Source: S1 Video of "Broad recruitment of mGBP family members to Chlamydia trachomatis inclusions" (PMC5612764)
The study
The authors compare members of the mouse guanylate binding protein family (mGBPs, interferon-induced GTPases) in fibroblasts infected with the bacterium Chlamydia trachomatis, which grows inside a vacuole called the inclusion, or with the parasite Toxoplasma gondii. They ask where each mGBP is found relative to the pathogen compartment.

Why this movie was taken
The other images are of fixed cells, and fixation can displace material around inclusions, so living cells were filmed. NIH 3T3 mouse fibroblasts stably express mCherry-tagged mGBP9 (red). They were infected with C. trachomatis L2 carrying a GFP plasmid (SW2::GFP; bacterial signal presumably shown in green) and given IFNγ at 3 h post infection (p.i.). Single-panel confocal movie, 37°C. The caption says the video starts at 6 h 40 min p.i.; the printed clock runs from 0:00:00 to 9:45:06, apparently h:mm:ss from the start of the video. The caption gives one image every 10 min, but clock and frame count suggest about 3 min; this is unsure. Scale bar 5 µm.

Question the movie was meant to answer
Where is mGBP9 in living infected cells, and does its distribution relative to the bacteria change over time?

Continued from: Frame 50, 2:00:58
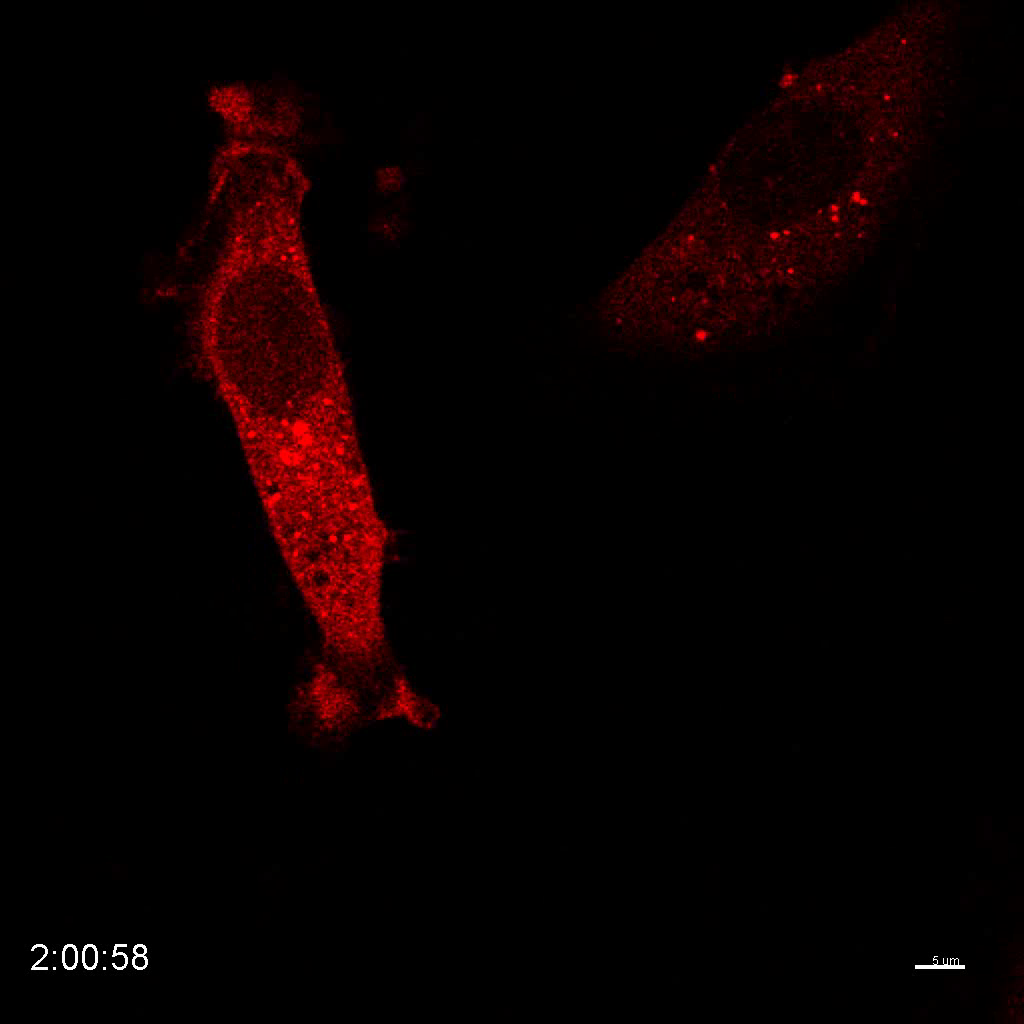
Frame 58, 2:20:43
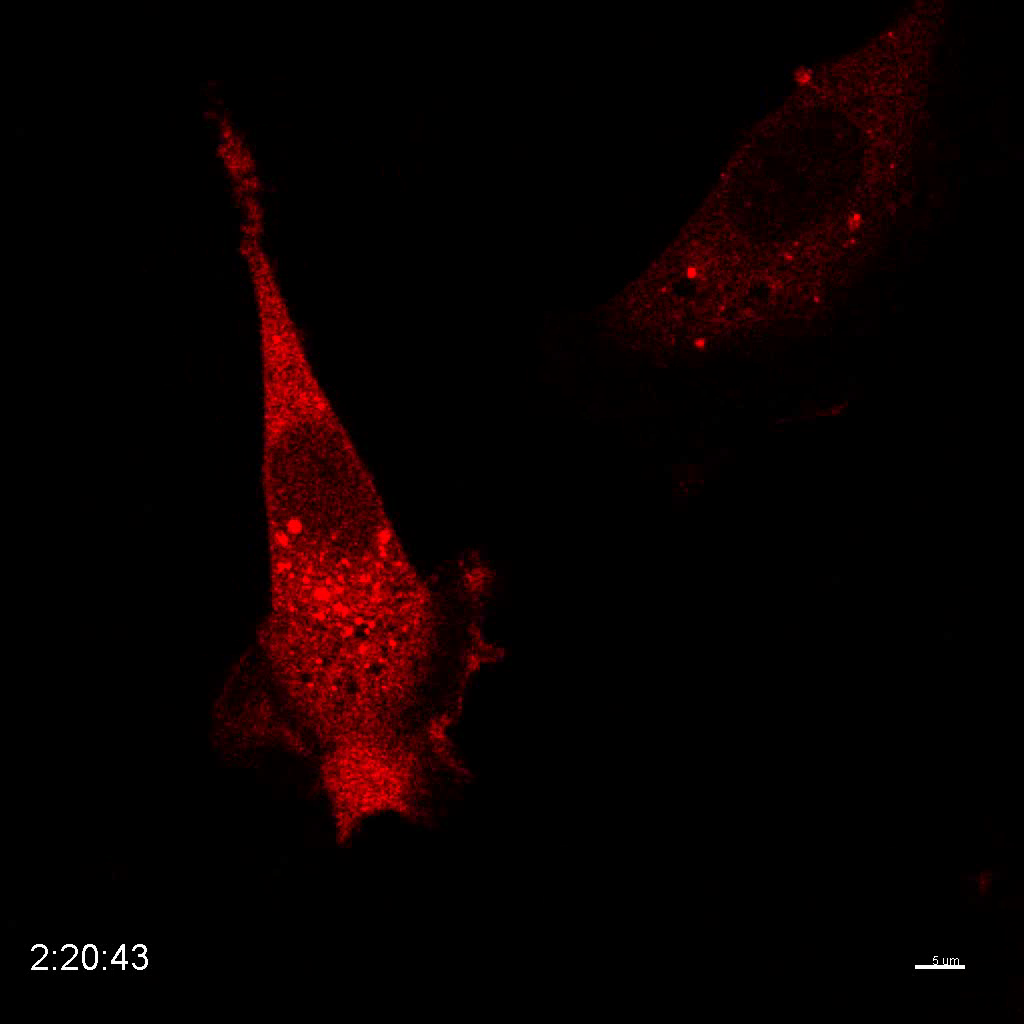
The brighter fibroblast now polarises more clearly toward the puncta side. By 2:10 that end has spread a broad, ruffled front, and by 2:20 thin lamellae flank the cell body, roughly doubling the front's width to about 29 µm. Its tip advances about 11 µm and the nucleus follows by about 15 µm, against 1 µm in the neighbour. The opposite end loses its ruffle and thins to a beaded tail that still reaches its old position. Actin growth in front and contraction pulling on a still-adherent rear probably explain this; given earlier reversals, the polarity may not last.

The mGBP9 puncta lead the nucleus, some now pressed against its front corners, others clustered ahead among holes of about 1-1.5 µm. In the neighbour, two holes of about 2 µm become distinct, one with a large punctum alongside. That contact is worth following, but it is not a rim. At about 9 h p.i., without bacterial GFP, targeting remains unshown.

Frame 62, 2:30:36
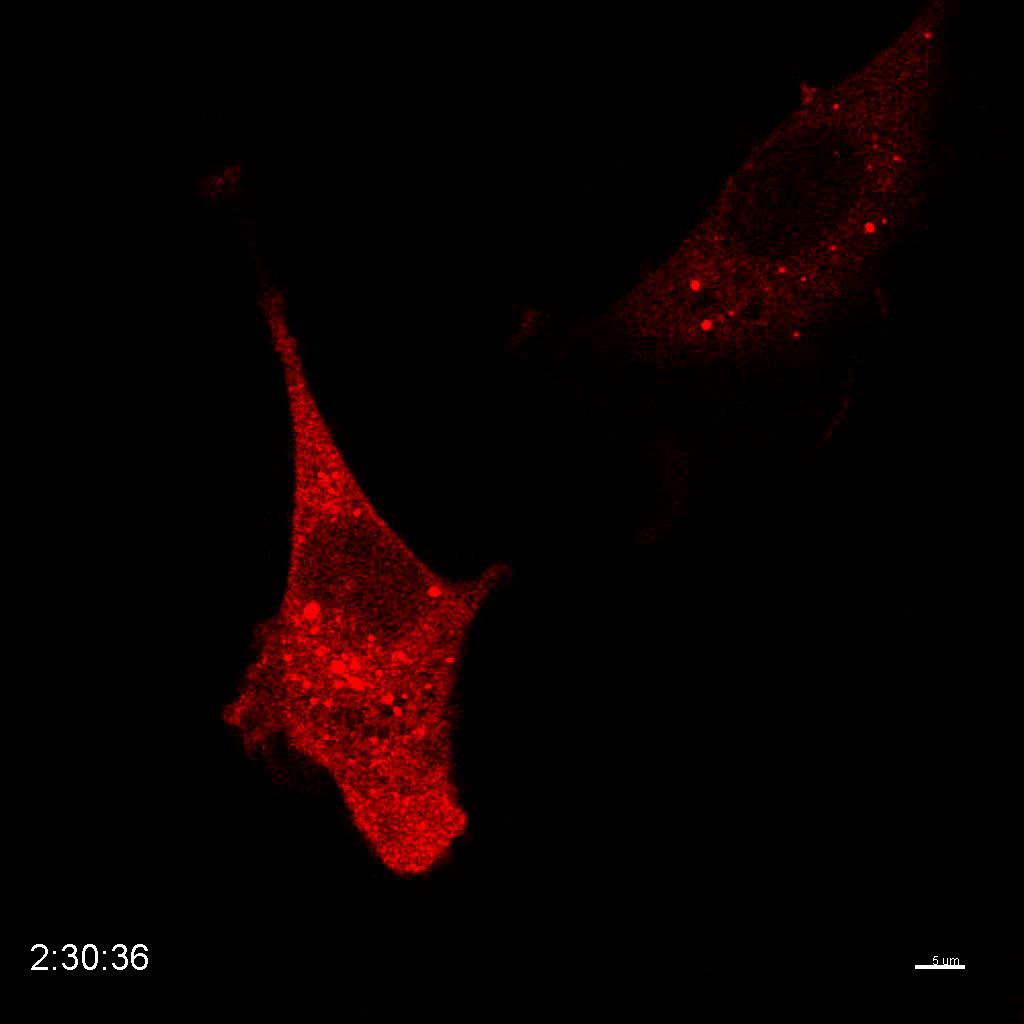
The brighter fibroblast keeps the polarity it had just gained, and its body now catches up with its front. The nucleus advances about 12 µm, against about 2 µm in the neighbour, while the leading tip gains only a few µm, swings sideways and fills in as a blunt, rounded lobe. The flanking lamellae retract or fold, leaving one hooked process. The tail thins to a faint strand with a remnant at its end, probably under contractile tension with some rear adhesion remaining.

The main mGBP9 cluster and the large puncta at the front corners of the nucleus travel with it, further supporting association with perinuclear cytoplasm. A small group is now distinct behind the nucleus too, so the puncta are not confined to one side. One hole of about 1 µm has puncta on its edge, but no continuous rim.

In the neighbour, the holes blur, perhaps through a focus change, so the earlier punctum-hole contact is not confirmed as stable. At about 9 h 10 min p.i., without bacterial GFP, targeting remains unshown.

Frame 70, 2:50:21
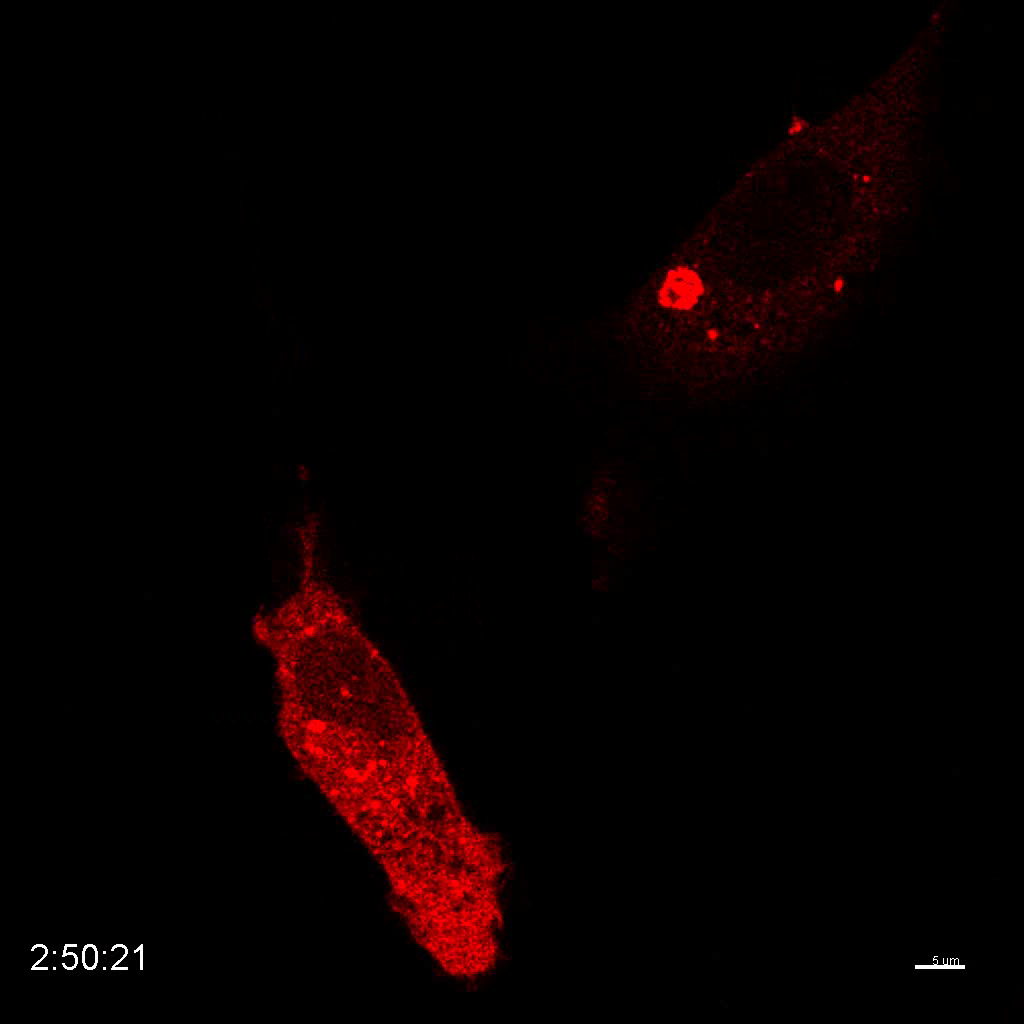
The neighbour now concentrates mGBP9 into one large juxtanuclear structure, the first clear redistribution that cell movement does not explain. Within one imaging interval, by 2:40, a lumpy rosette about 4-5 µm across appears where a single large punctum had been, close to several holes. By 2:50 it looks more compact, but mGBP9-poor gaps remain inside. Diffuse mGBP9 is dimmer and fewer small puncta are distinct, so protein was probably drawn from both pools, although a focus change could contribute.

GTP-driven GBP assembly on a young inclusion or on clustered vesicles would fit; a protein aggregate, autophagic structure or arrival from another focal plane remains possible. Without bacterial GFP at about 9 h 30 min p.i., this is recruitment to an unidentified compartment, not proven targeting.

The brighter fibroblast keeps its polarity: its nucleus and front advance about 11-12 µm, partly through drift, while its tail shortens by roughly 30 µm. Its puncta form no comparable structure, despite higher mGBP9 levels, so expression level alone does not explain the rosette.

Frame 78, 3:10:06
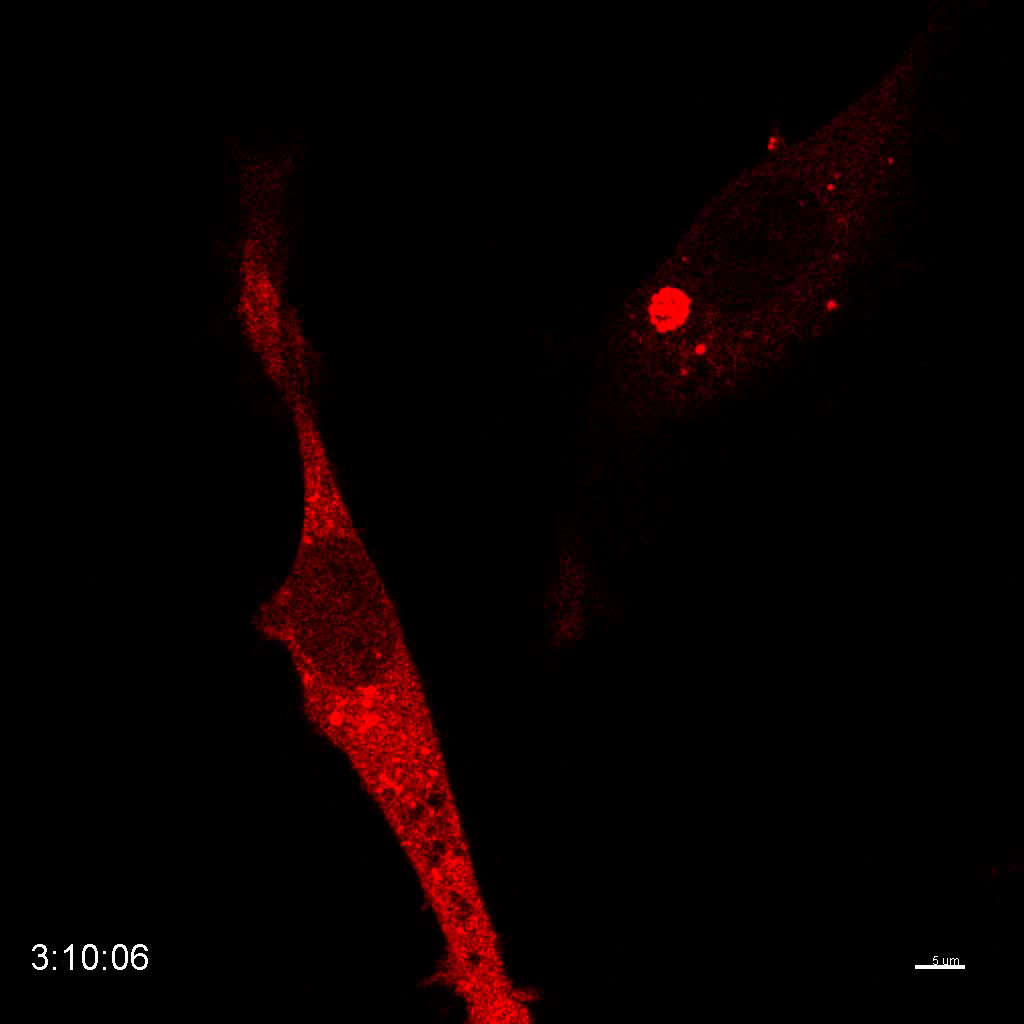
The neighbour consolidates its mGBP9 structure rather than dispersing it, so the redistribution begun at 2:40 has lasted about 30 min. It stays about 4 µm wide and moves only about 2 µm, roughly with the nucleus, but becomes rounder and more solid, with a knobbly edge and few gaps. This could be continued mGBP9 assembly filling spaces among clustered vesicles, or around closely packed bacteria; bright signal and focus may hide remaining gaps. Its persistence makes a passing focus change less likely as the whole explanation. Nearby puncta become more numerous by 3:00, then fewer, and none visibly fuses with it.

The brighter fibroblast has lost its one-sided polarity. A broad process regrows along the old tail, reaching over 30 µm beyond it, while the other end leaves the field, so the cell now exceeds 85 µm. Its perinuclear puncta cluster tightly, and the holes line up in the narrowed cytoplasm without rims. With no bacterial GFP at about 9 h 50 min p.i., the neighbour's compartment remains unidentified.

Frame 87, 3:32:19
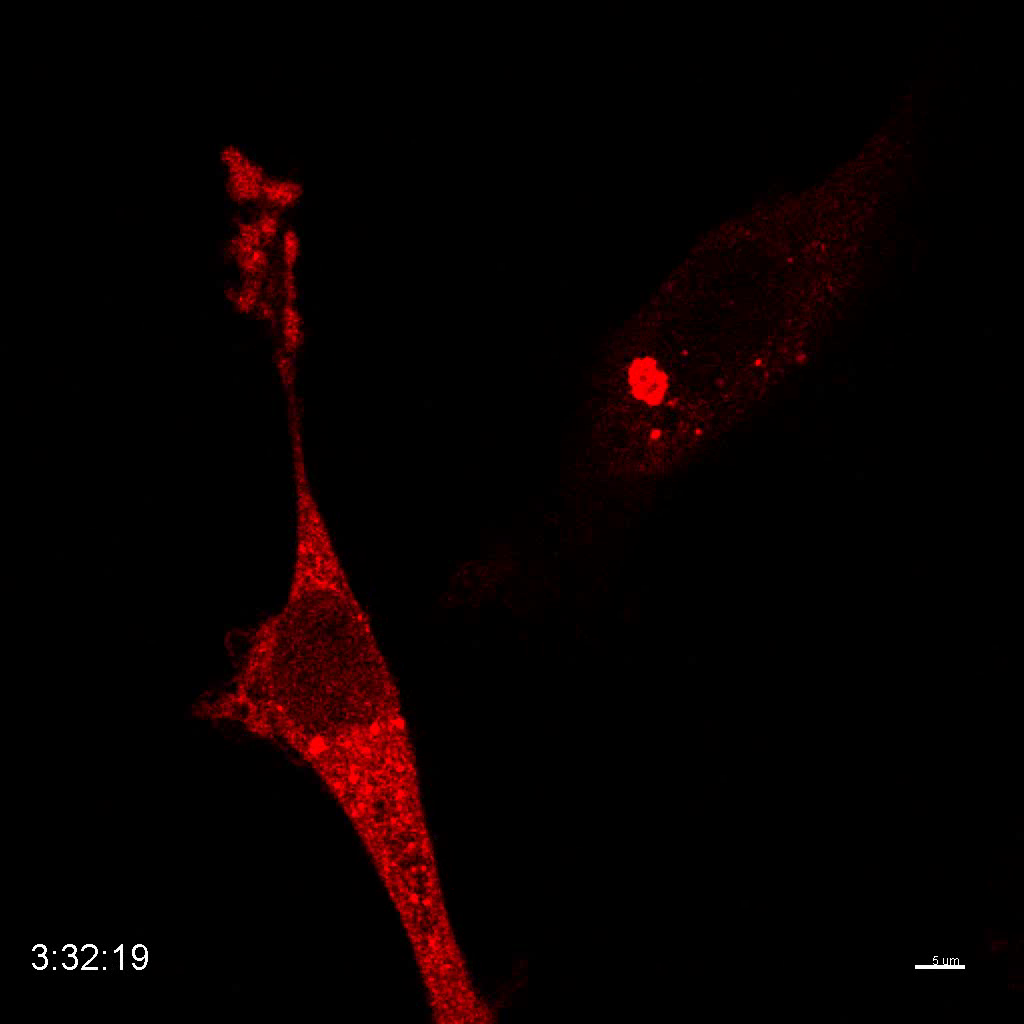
The neighbour keeps its juxtanuclear mGBP9 structure but remodels it: a compact, round body becomes a lobed one of about 4 × 5 µm, with small mGBP9-poor gaps inside. It had developed a knob by 3:22 and the gaps are clear by 3:32, which weakens my suggestion that mGBP9 was filling the spaces. Coats around several packed vesicles or bacteria would fit better than one solid aggregate, though focus or rotation could also expose the gaps. The structure shifts about 7 µm, roughly with the nucleus and partly through apparent drift, so it has stayed juxtanuclear for over 50 min.

The brighter fibroblast's regrown process thins to a neck about 1 µm wide, with a lumpy end still in place as the nucleus moves away. Tension on an adherent tail is probable. Thin looped ruffles spread beside the nucleus, so actin is also active there. Puncta flank some small holes further out, without continuous rims. With no bacterial GFP at about 10 h 10 min p.i., the compartment remains unidentified.

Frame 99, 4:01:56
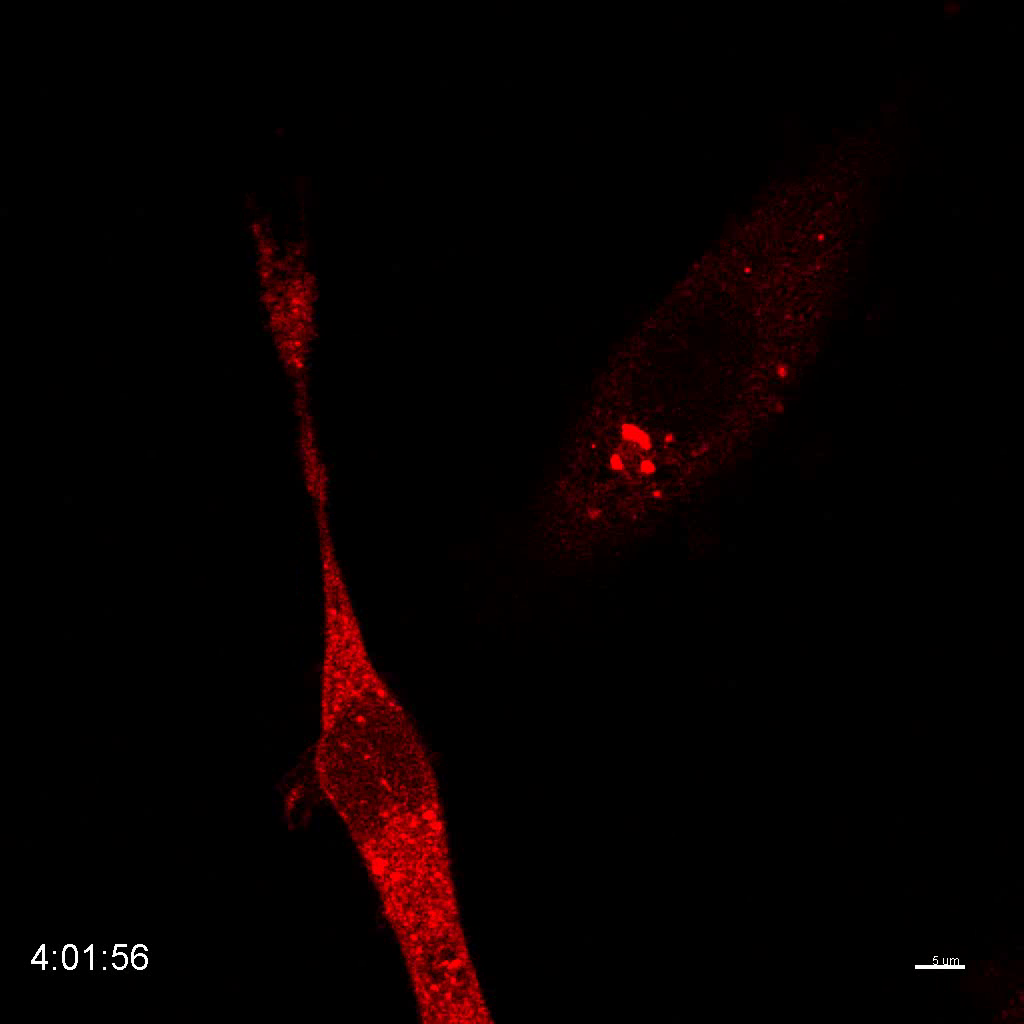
The neighbour's mGBP9 structure opens into a beaded ring by 3:52, then breaks into patches around a persistent core. By 4:01, a crescent about 3 µm long and two puncta of about 1.5 µm sit on the edge of a round, granular core, the whole still about 4-5 µm across and beside the nucleus. The core is dimmer than the patches but roughly 1.8 times as bright as the surrounding cytoplasm, unlike this cell's mGBP9-free holes. mGBP9 is therefore inside or over the compartment as well as in patches on it, which argues against a simple coat on a sealed vacuole. A damaged endolysosome or autophagic body is a possible fit, since human GBP1 gathers on ruptured endolysosomes (PMC10253393). The signal held in bright bodies falls by about a fifth from 3:42 while diffuse mGBP9 rises about 10%, so some protein has probably returned to the cytosol; puncta over the brighter cell's nucleus at 4:01 mean a focus change may contribute.

The brighter fibroblast remains stretched. Its nucleus moves about 11 µm away from the tail tip, partly by drift, while the tip's lumps gather into a tapered, granular end. A side protrusion withdraws, re-forms and becomes a hooked ruffle, showing continued actin activity. With no bacterial GFP at about 10 h 40 min p.i., the neighbour's ring is the best candidate for targeting so far, but an inclusion inside it is unproven.

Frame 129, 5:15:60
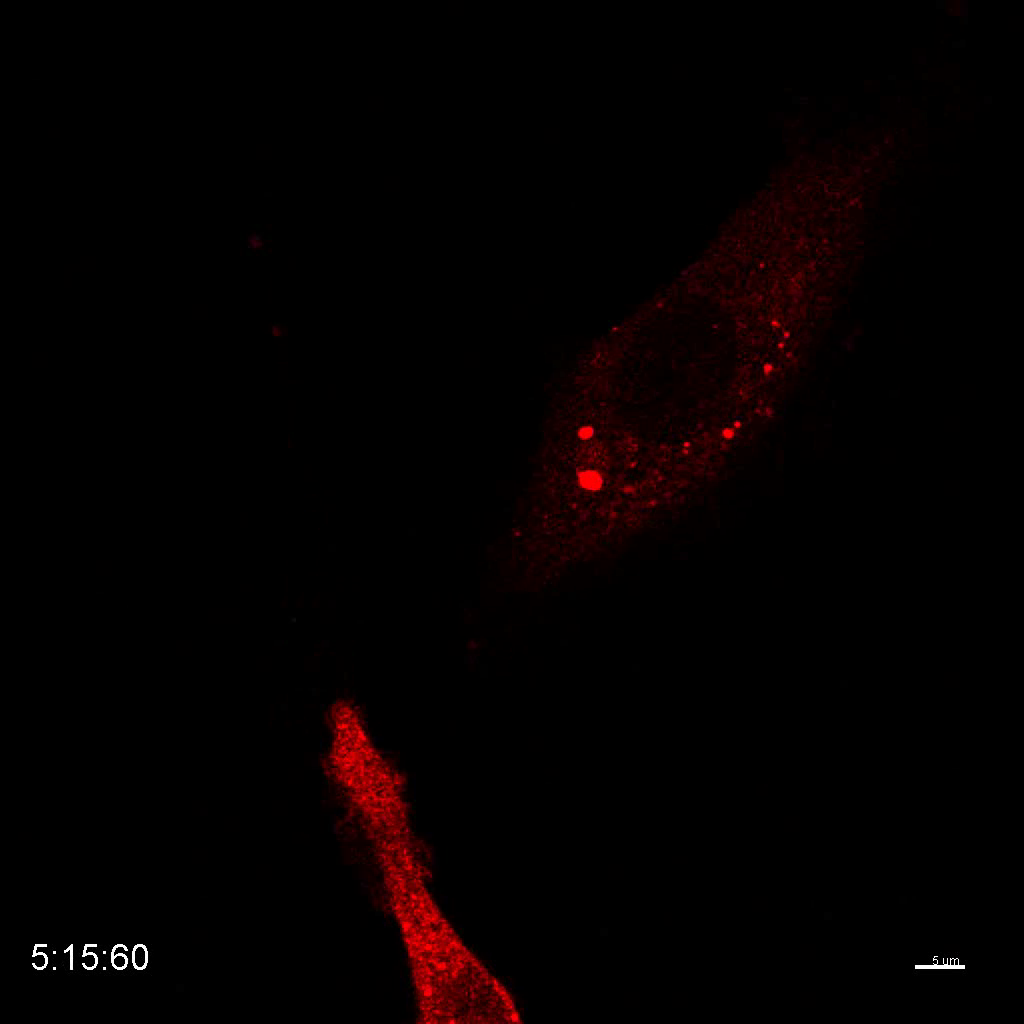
The neighbour's mGBP9 structure does not re-form a ring, but its granular core lasts. The patches around it regroup repeatedly and end as two solid bodies, about 1.4 and 2.3 µm wide and 5 µm apart, lying on opposite sides of a dim patch about 3 µm wide. That patch stays about twice as bright as nearby cytoplasm in successive images from 4:11 to 5:11, so it is probably the same core. mGBP9 patches sliding on, merging at or leaving the edge of one lasting, mGBP9-containing compartment would fit; a coat on a sealed inclusion fits less well. Small puncta also become more numerous along the opposite nuclear flank; shedding from the larger bodies is possible, but so is new assembly.

The brighter fibroblast frees its rear in steps. The tail tip holds until about 4:21, gives way by 4:31 and withdraws roughly 26 µm more by 4:41. The end then regrows about 12 µm before a last withdrawal of about 20 µm by 5:11, for a net loss of nearly 50 µm. It leaves specks of probable membrane on the old path, while the nucleus moves about 26 µm toward the field edge. The neighbour's nucleus shifts much less, so this is migration, probably through adhesion release and actomyosin contraction. Most of the cell's mGBP9 cluster is now out of view. At nearly 12 h p.i., no bacterial GFP is visible, so targeting remains unproven.

